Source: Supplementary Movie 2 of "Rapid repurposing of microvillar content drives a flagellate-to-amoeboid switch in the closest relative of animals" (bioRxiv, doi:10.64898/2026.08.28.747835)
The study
The authors squeeze single-celled S. rosetta into a thin space and use live imaging, expansion microscopy and cryo-electron tomography to study their cytoskeleton. An unconfined cell has an ovoid body, one apical flagellum and a surrounding collar of microvilli. Cultures also contain the prey bacterium Echinicola pacifica.

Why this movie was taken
It follows F-actin in the same living cells before and during confinement. Cells express LifeAct-mCherry, a live F-actin marker. Left panel: F-actin (pink) over transmitted light (grey). Middle: transmitted light alone. Right: F-actin alone, in inverted grey (darker means more signal). Epifluorescence and transmitted light. For live confinement, the methods describe lowering a coverslip with 2 µm micropillars by suction. The caption puts onset of confinement at 21 s. The printed clock runs from 0 to 217 s, about 1 s per frame. Scale bar 10 µm. Supplementary Movie 1 has the same layout and marker; the file is matched to Movie 2 by its listed caption.

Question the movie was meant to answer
Does the distribution of F-actin, or the shape of the cell and its collar, change when the cell is confined, and if so where and how fast?

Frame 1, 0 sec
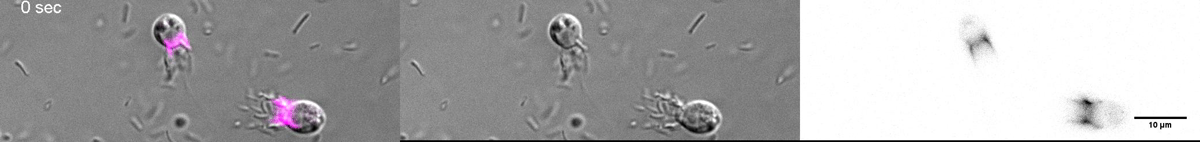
Two single *S. rosetta* cells are in their unconfined, flagellate-type state, with most of their detectable F-actin at the apical end. Each has a rounded to ovoid body, roughly 6 µm across, and a collar of microvilli that are known to be stiffened by parallel actin bundles. LifeAct is strongest at the collar base and along its flanks, where the epifluorescence view looks through more of the collar wall. The body has only a faint, slightly grainy signal with no rim, so any cortical actin under its membrane is sparse or below detection here.

Normally the apical flagellum beats to draw water through the collar, microvilli catch bacteria, and the cell engulfs them near the collar base. A thin line running out beyond the upper cell's collar is probably its flagellum; the lower cell's is not resolved. Rods clustered around the collar, especially in the lower cell, fit captured *Echinicola* prey. The dark and bright inclusions in the body are probably vacuoles and other organelles.

The coverslip's 2 µm pillars should leave a gap well below the body's diameter, so the cell must flatten and its cortex and collar will be loaded. In earlier work, confined *S. rosetta* switched to a blebbing, amoeboid form driven by actomyosin. The test is whether F-actin leaves the collar, builds at the cortex, or stays put. This frame is the baseline, 21 s before onset.

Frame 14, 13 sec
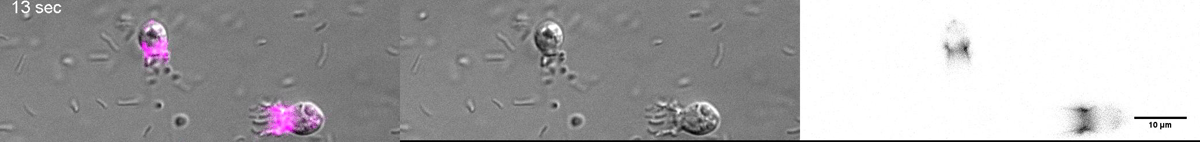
Both cells are still unconfined and flagellate-type, so this interval shows how much they vary before any load. The lower cell stays put with its collar erect, and its LifeAct remains concentrated at the collar base and flanks. The upper cell holds still until about 10 s, then shifts roughly 3 µm and swings its collar axis by 13 s. Its actin-rich collar base turns with the body, so this looks like rigid movement of the whole cell rather than actin redistribution. Its own flagellum or fluid flow, perhaps from the descending coverslip, could have moved it.

The thin line extending past this cell's collar comes into view repeatedly, most clearly at 10–12 s, and changes angle, as expected of its flagellum. Around 6–9 s, one or more other cells pass through, probably swimming. Their LifeAct lies apart from their bodies because the two channels were captured at different moments. Bacteria around both collars keep changing position, consistent with feeding flow, though ingestion is not visible.

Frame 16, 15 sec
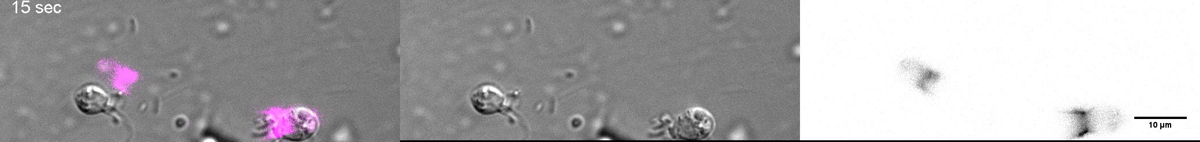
The upper cell detaches or is swept from its place, while the lower cell stays put. Its body shifts and turns by about 4 µm at 14 s, then covers more than 10 µm in the next second, with a curved flagellum trailing from its collar end. Choanoflagellates normally swim body-first, pushed by this flagellum, so it may be swimming. However, most free bacteria have also been displaced or lost focus, which makes flow from the descending coverslip at least as likely. By 15 s its LifeAct lies about 7 µm from the body because the channels were taken at different moments. Its actin is still apical, though blurred; the uneven actin prongs at 14 s could be a bent collar or motion blur.

The lower cell's transmitted-light body shifts roughly 1 µm toward its collar and its microvilli become harder to trace, but its LifeAct pattern does not change. That suggests early mechanical disturbance or refocusing, not actin remodelling. Neither body is visibly flattened or blebbing.

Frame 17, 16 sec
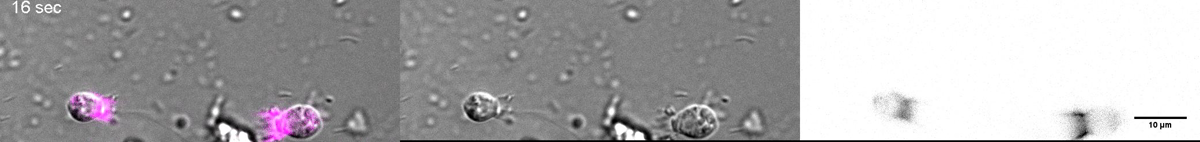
The displaced upper cell has nearly come to rest and is still flagellate-type. Its body shifts only about 2 µm and turns, and LifeAct again overlies the collar and apical body. This realignment supports the view that the offset at 15 s came from movement between exposures, not from actin leaving the cell. Most F-actin is still at the collar base and in the short collar, with a weak grainy signal further back, so being swept or swimming here did not dismantle the collar's actin. The flagellum now trails as a faint, nearly straight line from the apical end. Such an abrupt stop favours a brief burst of flow over sustained swimming, though the cell could also have touched a surface.

The lower cell's vacuoles and other inclusions look more distinct, but its body keeps its unconfined short axis of about 6.5 µm, so there is no clear compression yet and a focus change is the simpler reading. Its collar-base LifeAct is unchanged, and neither cell shows blebs.

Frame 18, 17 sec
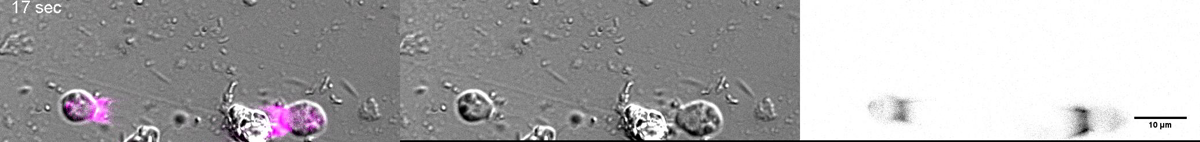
The descending coverslip has probably reached both cells and begun to squeeze them, though neither has yet remodelled its actin. Both bodies broaden by about 1 µm within this second, the larger from roughly 6.5 to 7.6 µm across its short axis, with inclusions distinct; part of that could be a halo from refocusing. Many more rod-shaped bacteria come sharply into view across the field, as expected if the coverslip or the film of bacteria on it is reaching the focal plane, though a focus adjustment could do the same.

A coarse, refractile clump, already partly visible at 16 s, now abuts the lower cell's collar. It carries no detectable LifeAct, so it is probably debris or aggregated bacteria rather than a cell protrusion.

The microvilli are harder to follow in transmitted light, yet LifeAct still marks each collar base and flank, so the collars have not been retracted or dismantled, and the body still lacks a LifeAct rim. The upper cell barely moves, which further supports a brief burst of flow at 14–16 s. Neither cell blebs.

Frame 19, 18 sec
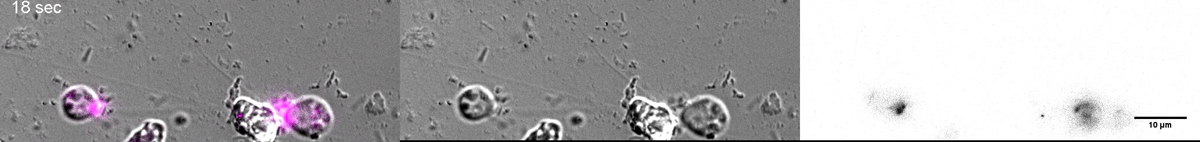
Compression continues: both bodies broaden again within this second, the larger to about 8.4 µm across its short axis and the smaller to about 7.4 µm, up from roughly 6.5 and 5.7 µm at 16 s. The increase is progressive and occurs in both cells, which fits a coverslip still coming down, with a focus halo adding to it.

LifeAct blurs in both cells at once. In the upper cell, the bar and flanks at the collar base become one compact apical spot with a ragged fringe. In the lower cell, the sharp band becomes a rounder, diffuse patch with weak signal fanning sideways. Because free bacteria also shift or fade from view, most of this is probably defocus as the cells are pushed through the focal plane; tilting or splaying of the microvilli could contribute. The signal stays apical, so nothing here shows actin bundles coming apart.

Neither body shows a clear cortical actin build-up or blebs. The clump beside the lower cell now carries a small bright spot, which could be autofluorescence or trapped cell material.

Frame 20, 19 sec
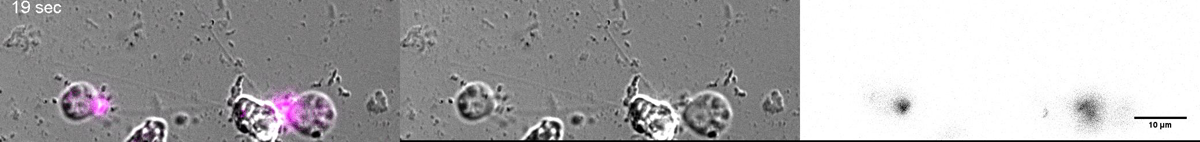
Both cells are still being flattened and have made no detectable actin response. Their short axes reach about 9.4 and 8.2 µm, roughly 40% more than at 16 s, although they keep bright rims and rounded outlines. The larger cell keeps a diffuse apical LifeAct patch, strongest in an arc along the apical edge of the body. F-actin is therefore still anchored around the collar base. The blur has lasted two frames, as a lasting focus offset would give, though a collar held tilted or splayed would look similar.

In the displaced cell, the apical spot is rounder and sits up to 1 µm further from the body centre. The collar base may have tipped slightly, but this is within the range of a small movement between exposures.

Neither cell shows blebs or a cortical actin build-up, although a thin rim could be hidden by the blur. The small bright spot beside the clump is now a faint curved streak, as a defocused speck would be.

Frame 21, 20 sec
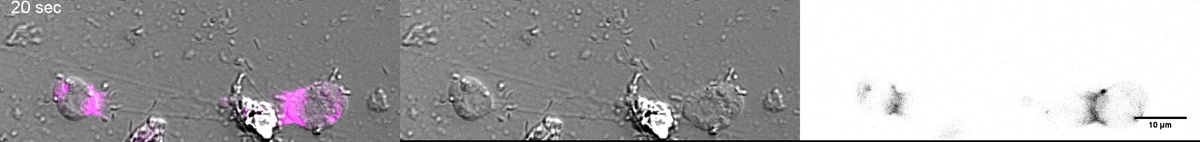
The flattening begun at 17–18 s now completes, and both cells spread into thin, confined bodies. The body beside the clump widens from roughly 9 to 12 µm and the displaced cell from about 8 to 9 µm. Their bright rims and dark inclusions fade, as expected when a rounded cell becomes thin, though refocusing adds to this. The clock puts this about 1 s before the captioned onset.

The collars are splayed but still present. LifeAct sharpens into a wide apical band whose corners fan outward, with weak signal reaching 2–3 µm beyond the larger cell's apical edge, consistent with microvilli and their base being pressed into the plane.

A thin LifeAct rim now runs around most of the larger body and part of the smaller one. None was visible in sharp frames before compression, so this probably marks very fast cortical actin assembly. Flattening could also have brought a faint existing cortex into focus, and the two frames before this one were too blurred to time its start. Outlines are irregular, without clear blebs.

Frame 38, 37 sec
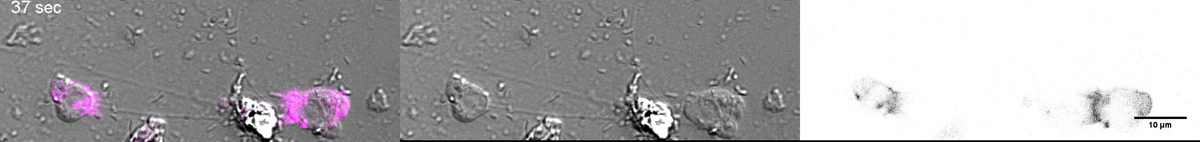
The confined cells begin to draw in their collars while their cortex gains actin, and the larger one starts blebbing. Its LifeAct beyond the apical edge falls by about half between 20 and 38 s and reaches less far out, although the cell as a whole does not dim, so bleaching does not explain it. Rear and flank signal strengthens over the same seconds, with bacteria still in focus, which favours real cortical assembly. Collar actin could supply it, but the movie cannot trace filaments. In the smaller cell the apical edge recedes nearly 1 µm and rear LifeAct shifts between patches and a thin rim, without a clear bleb.

At about 28 s a smooth, LifeAct-poor lobe pushes out at the larger cell's rear, beyond the existing rim. It widens by 31 s, fills with LifeAct by 34 s and has an actin-rich edge by 37 s. That order suggests pressure pushed membrane off the cortex, or out through a weak point, before a new cortex assembled; myosin contraction probably helps, but is not visible here. A second pale bleb is already swelling on the lower side by 37 s.

Strong splayed actin remains at both collar bases, so cortex formation overlaps with collar shortening.

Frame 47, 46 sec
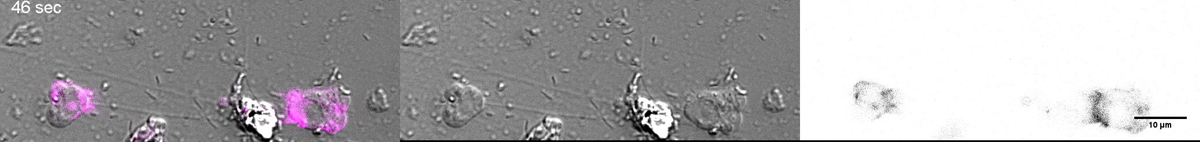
The cell beside the clump is now in repeated blebbing, with one bulge gaining actin and drawing back as others push out. The first rear bulge pulls in by just under 1 µm between 37 and about 42 s while its actin-rich edge thins and breaks into patches, as expected if new cortex contracts and then disassembles. Meanwhile the pale lower bleb swells by 42 s, then gains grainy LifeAct and a faint edge by 46 s. Between 44 and 46 s another pale lobe starts at the rear corner, leaving the old LifeAct patch inside the new membrane. This again fits pressure driving membrane off or through weakened cortex before actin reassembles; myosin probably helps supply the pressure.

Both collars keep shrinking. LifeAct beyond the larger cell's apical edge is down to about 40% of its 20 s level, and the smaller cell's apical edge recedes about another micrometre. Strong actin remains at both collar bases, so blebbing does not wait for the collar to be fully resorbed. A few fine lines still fan from the smaller cell's apex, probably microvilli, together with a long straight line, probably its flagellum. That cell also begins a LifeAct-poor lobe on its lower rear flank.

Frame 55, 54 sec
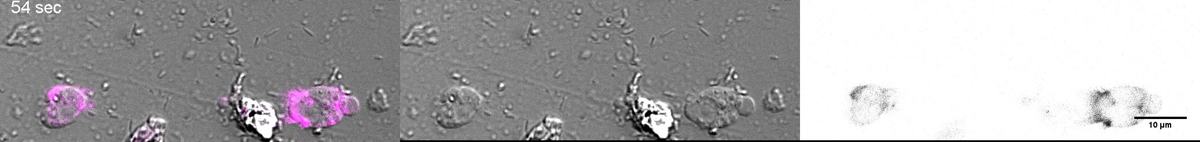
The smaller cell loses its flagellum from view within about 5 s, as part of its change to an amoeboid state. The straight line from its apex is about 25 µm long at 45 s, shortens from the far end to about 13 µm at 48 s and 4 µm at 49 s, and is gone by 51 s, with tiny beads appearing along its former track. Rapid breakdown or retraction fits better than swinging out of focus, because the remaining stretch stays sharp and straight. The fine microvillus-like lines at the apex also disappear by about 50 s, the apical edge keeps receding, and the apical share of LifeAct drops from about 40% to under 30%, while a cap of actin gathers on the rear flank and the pale lower lobe fills faintly. Reuse of collar actin would explain this, but is not traced here.

The larger cell inflates a rear bleb over about 7 s into a smooth, nearly organelle-free dome roughly 3 µm wide. It stays LifeAct-poor until about 53 s, with patchy cortex across its neck, then gains a weak, even signal at 54 s, either early cortex or soluble probe. The narrow neck fits pressure pushing membrane through a local weak point. The older lower bleb draws in and rounds off. The larger cell's collar signal continues to fade slowly.

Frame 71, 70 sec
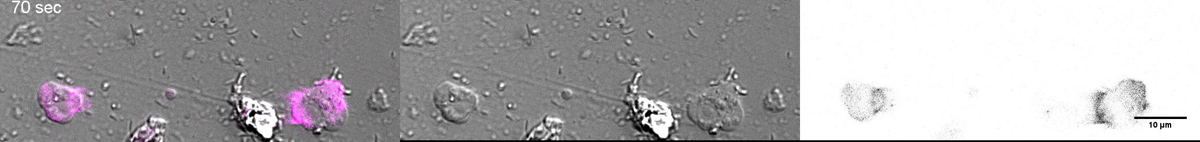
The larger cell completes a full bleb cycle, then shifts its protrusion to neighbouring parts of the rear cortex. The rear dome gains a LifeAct-rich rim by 57 s, supporting cortex assembly. It then shrinks into a dense knob by 62 s and is nearly absorbed by 67 s. Assembly before retraction fits a contractile actin shell, probably pulled by myosin; some of the darkening may be actin crowding into less volume. The whole cycle takes about 20 s, whereas retraction alone is described as taking 1–2 min in other cells [PMC4632591].

As the dome withdraws, a broader lobe spreads on the upper rear flank from about 60 s. It fills with LifeAct and has a strong edge by 70 s, while a LifeAct-poor bulge emerges lower down at 67–70 s. Pressure probably finds the next weak cortical site.

The larger cell's collar is now largely drawn in: LifeAct beyond its apical edge is down to about a quarter of the 20 s level, while a bright band stays along the edge itself. In the smaller cell, the actin cap fades by 62 s and a pale lobe emerges there by 65 s, consistent with local cortical weakening. Its apical LifeAct rebounds briefly near 60 s, then falls again; by then its apical edge has receded about 3 µm since flattening, leaving a faint fringe.

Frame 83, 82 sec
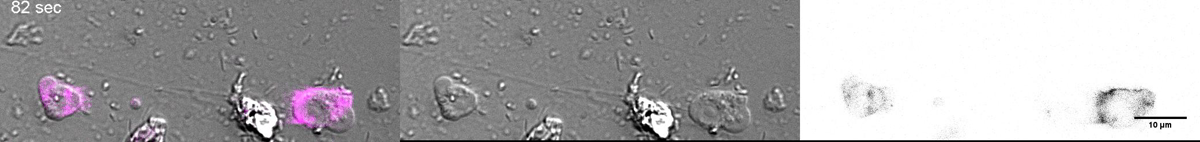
The larger cell pulls in its actin-rich upper flank while the weakly covered rear cortex next to it gives way. The upper lobe sinks about 1.5 µm between 70 and 80 s, and its LifeAct sharpens into a strong, nearly straight edge. This again fits cortex contracting after assembly, with myosin the likely but unseen motor.

Meanwhile the pale rear bulge expands to about 76 s, then spreads sideways toward the upper corner by 78 s. An older LifeAct band stays up to 2 µm inside the new membrane, as expected if membrane peels progressively off existing cortex. Actin signal reaches the upper part of this bulge by 80–82 s, while the lower part stays pale and rounds out. One bleb is thus being stabilised unevenly, and contraction nearby may help push cytoplasm into its weak side.

Collar resorption in this cell is nearly complete: its apical LifeAct now lies along the body edge and merges with the flank cortex, with only a weak fringe, about a quarter of its 20 s signal, outside. The smaller cell's rear lobe swells into a rounded bleb, with only faint LifeAct inside and patches near its base; its apical zone is much weaker than just after flattening.

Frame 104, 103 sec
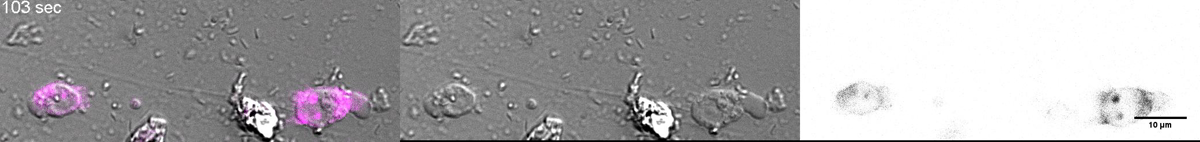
The larger cell repeats the bleb cycle, with assembly and contraction at one rear site followed by rupture or detachment at the next. Its pale lower rear lobe broadens until about 89 s, with the older LifeAct band left inside it. LifeAct then enters by 92 s, and the lobe becomes a dense, withdrawn edge by 96 s. Meanwhile a smooth, organelle-free bleb pushes out at the neighbouring upper corner and grows into a roughly 4 µm dome by 100 s. Strong actin stays across its neck, while faint LifeAct spreads into its base by 103 s, either soluble probe or early cortex. Contraction of the lower lobe probably helps drive fluid through this weak site.

Apical actin is now reorganised as well. The strong upper-flank actin fades by 89 s, the apical band separates into two clumps, and compact foci bud from its inner side by about 94–103 s. LifeAct along the apical edge falls by about 40%, and the fringe outside it to roughly a fifth or less of its 20 s level, so the collar is almost gone while some actin remains at its former base.

The smaller cell draws in its rounded bleb after LifeAct enters, then extends a pale lower rear lobe beside an actin-rich patch. Its apical spots weaken to a faint fringe.

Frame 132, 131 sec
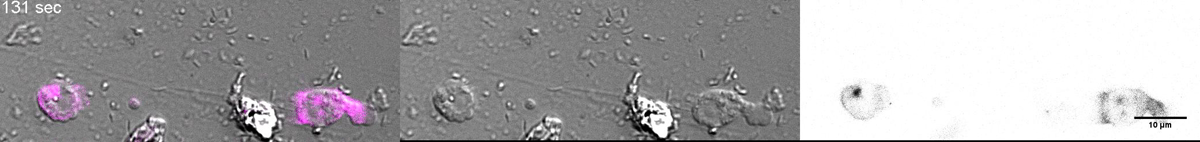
The larger cell keeps extending one protrusion: actin advances into the bleb while its tip stays soft. At 108 s the upper rear dome is pale and pinched at an actin-rich neck. LifeAct then fills it from the neck outward, and it reaches about 8 µm by 117 s and roughly holds that length to 131 s, still almost organelle-free. A pale cap persists beyond the actin, and from about 129 s a new pale bulge swells at the tip. Cortex probably stiffens the sides, channelling pressure to the weak end.

At the other end, the foci that budded from the apical band drift about 1.5–2 µm inward and separate from it by about 112 s, while the apical edge hardly moves. Actin is thus leaving the former collar base for the cell interior, though whether as filaments or around vesicles is unknown.

The smaller cell shortens from about 10 to 8 µm and rounds up, while a small lower bleb forms by 112–117 s and is absorbed by about 126 s, leaving a thin LifeAct rim. A dense focus, clear from about 109 s, outlasts its earlier caps; it could be a contracted cortical patch or actin around a vacuole. Its apical fringe is at its faintest, holding about a fifth of the cell's LifeAct, against about half at 20 s.

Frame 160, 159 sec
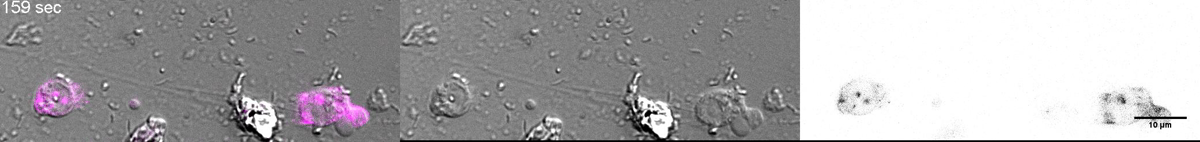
The larger cell keeps its protrusion through repeated bleb renewal at the tip, but the protrusion no longer lengthens. The tip bleb rounds up by 136 s, and LifeAct fills it from the neck and rims its upper side by 140 s. The lower side stays pale and becomes the next bulge by 145 s. Another follows at 154 s, and by 159 s a LifeAct-rimmed lobe sits above a fresh pale one. Each new cortex probably stiffens and contracts, diverting pressure to the bare membrane beside it, so the tip turns sideways. The body and collar end do not advance, so this blebbing produces no net migration here.

The smaller cell pushes out a LifeAct-poor rear lobe by 145 s, which gains actin patches by 154 s. Its dense focus stays inside as that membrane moves outward, then breaks into smaller spots by 159 s. This favours actin around a vacuole over edge cortex, though cortex pressed against the glass could look the same.

The collars do not regrow: the larger cell keeps only a weak residue beyond its apical edge, with internal foci behind it, and the smaller cell a faint apical fringe. The flagellum-like line at the larger cell's apex is still present, so that cell has not lost it as the smaller one did.

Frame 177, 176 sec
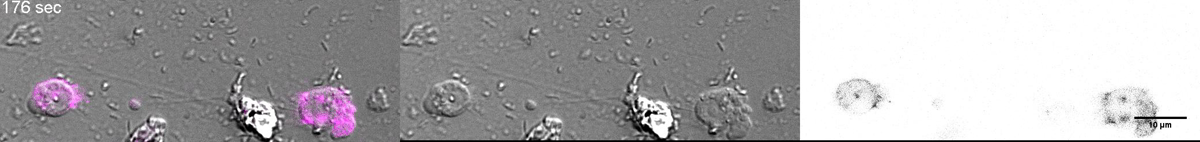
The larger cell retracts the older, actin-rich half of its protrusion while stabilising the newer bleb beside it. The upper lobe, already covered in LifeAct at 159 s, shrinks to a small knob by 168 s and is almost absorbed by 176 s, drawing that edge back about 3 µm. Over the same period LifeAct enters the pale lower lobe from its base, from about 165 s, and fills it by 173 s with little further growth. This fits contraction of a mature cortex, probably by myosin, returning fluid to the body or to the neighbouring lobe. The protrusion thus turns sideways, and the body still does not advance.

In the smaller cell, a rear LifeAct patch strong at 162 s fades by 168 s, and a pale lobe then swells there while an older rim stays inside, again suggesting local cortical weakening or detachment. Its central focus re-formed by 165 s, so the break-up at 159 s was temporary; it nearly vanishes at 173 s, pointing to actin turnover or movement out of focus.

The larger cell's collar stays resorbed, with weak actin along its apical edge. The smaller cell's apical LifeAct rises from about a fifth to a third of its total by the early 170s, without visible microvilli, so actin can return to the apical region without a rebuilt collar.

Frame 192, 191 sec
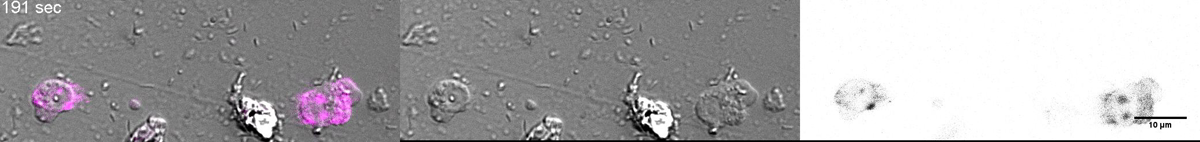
The larger cell pulls in what remained of its protrusion and blebs at the opposite rear corner. The lower lobe, filled with LifeAct by 173 s, recedes about 2 µm by 186 s, leaving a smooth, actin-bearing rear edge. The long protrusion was thus temporary. A thin, LifeAct-poor membrane arc lifts off the upper corner by 178–181 s, becomes a dome at 184–186 s, then spreads down the rear. LifeAct appears at its upper edge at 188 s and fills that part by 191 s, while the lower part stays pale. Contraction of the old lobe probably helps drive fluid into the weak corner.

In the smaller cell, the central focus brightens to 181–184 s and nearly fades by 191 s. A nearby refractile granule stays sharp, favouring actin turnover over defocus. Its rear lobe shrinks slightly as a pale lower bleb emerges by 186 s, and a dense patch builds on the lower flank beside its former collar, making up much of its stronger apical signal. The larger cell shows only residual actin at its apical edge, with separate foci inside the body.

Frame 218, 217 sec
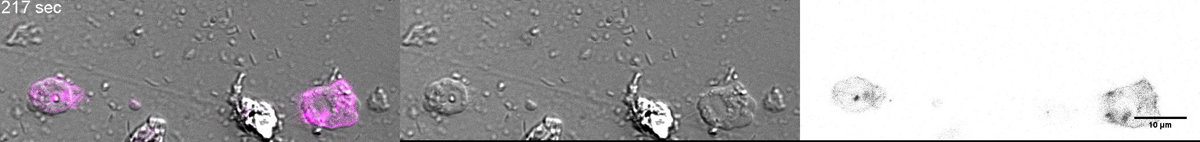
The larger cell moves its blebbing around the rear cortex, and is still doing so when the movie ends. LifeAct fills the corner bleb by 195 s, and the lobe draws in to an angular, actin-rich edge by 200 s. A LifeAct-poor arc then lifts off farther up, and actin fills it by 204 s. A second pale bleb opens on the lower flank at 204 s, spreads to the rear corner by 213 s and gains LifeAct by 217 s, as another thin arc lifts beside it. Contraction at one site probably still drives fluid into the next weak one.

In the smaller cell, the dense flank patch and pale lower bleb are gone by 204 s, and a rear lobe extends by 208 s. Its central focus returns by 200 s, again suggesting turnover. Since flattening, this cell has crept about 5 µm away from where its collar stood, mostly in the first 40 s, while nearby debris kept its place.

Neither collar has returned. A weak, uneven apical residue remains in the larger cell and a patchy one in the smaller. Confinement flattened the cells over about 4 s and a cortical rim was visible at once; over the next minute the collars were drawn in while the cortex gained actin and began cyclic blebbing, so most F-actin ended up away from the microvilli.

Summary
An unconfined *S. rosetta* cell keeps most of its detectable F-actin in and around the microvillar collar, with only faint LifeAct and no rim in the body. One cell was swept or swam away at 14–16 s with its actin still apical. Both bodies then flattened over about 4 s (16–20 s), and a thin LifeAct rim was visible around the larger body as soon as it came back into focus at 20 s. Over the next minute the collars were drawn in. In the larger cell, LifeAct beyond the apical edge fell by half by about 38 s and to about a quarter by 70–80 s, while rear and flank cortex strengthened. The smaller cell's apical edge receded about 3 µm by 60 s, and its flagellum-like line shortened from about 25 µm to nothing between 45 and 51 s. From about 28 s the larger cell cycled: a LifeAct-poor bleb swelled away from the collar, actin filled and often rimmed it, and it drew in as a neighbouring site opened. This fits pressure pushing membrane off or through weak cortex, followed by cortical assembly and contraction; myosin is the likely but unseen motor. One protrusion reached about 8 µm by 117 s and was withdrawn by about 186 s. Cycling continued to 217 s without net advance of the larger cell; the smaller one blebbed more weakly but crept about 5 µm away from its former collar.

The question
Yes, both change. Bodies flatten progressively at 16–20 s and the collars splay. F-actin appears at the cortex within a second or so of full flattening and strengthens over the next 10–20 s, mainly at the rear and flanks. Collar actin declines over the same period, from 20 s to about 80 s, leaving a weak apical residue, so microvillar resorption and cortex formation overlap in time. This is consistent with collar actin being reused for the cortex, but does not prove it: filaments are not traced, soluble LifeAct can enter blebs, and cytoplasmic actin could contribute. Flattening and a blur at 18–19 s also hide exactly when the rim starts. Only two cells are followed, with no release or unconfined time control.

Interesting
1. Collar actin leaves by more than one route. Besides shortening at the outer edge, the larger cell's apical band loses about 40% of its signal at 86–104 s as compact foci bud from it and drift about 2 µm inward by 124 s. Fairly sure of the movement, unsure what the foci are; photoconvert collar actin before confinement and follow it with a membrane label.

2. The smaller cell's flagellum-like line vanishes in about 5 s, shortening from its tip and leaving beads, while the larger cell's stays in view much longer. Flagellar loss may be separate from collar resorption. Moderately sure of the event, one cell; label tubulin and membrane and image faster.

3. An older LifeAct band often stays inside newly expanded membrane (78–89 s), and neighbouring sites bleb in turn, mainly away from the collar end. Membrane may peel off the cortex, with contraction at one site pressurising the next. Fairly sure of the pattern, less of the cause; image membrane, LifeAct and myosin II together, and inhibit myosin or cut the cortex with a laser.

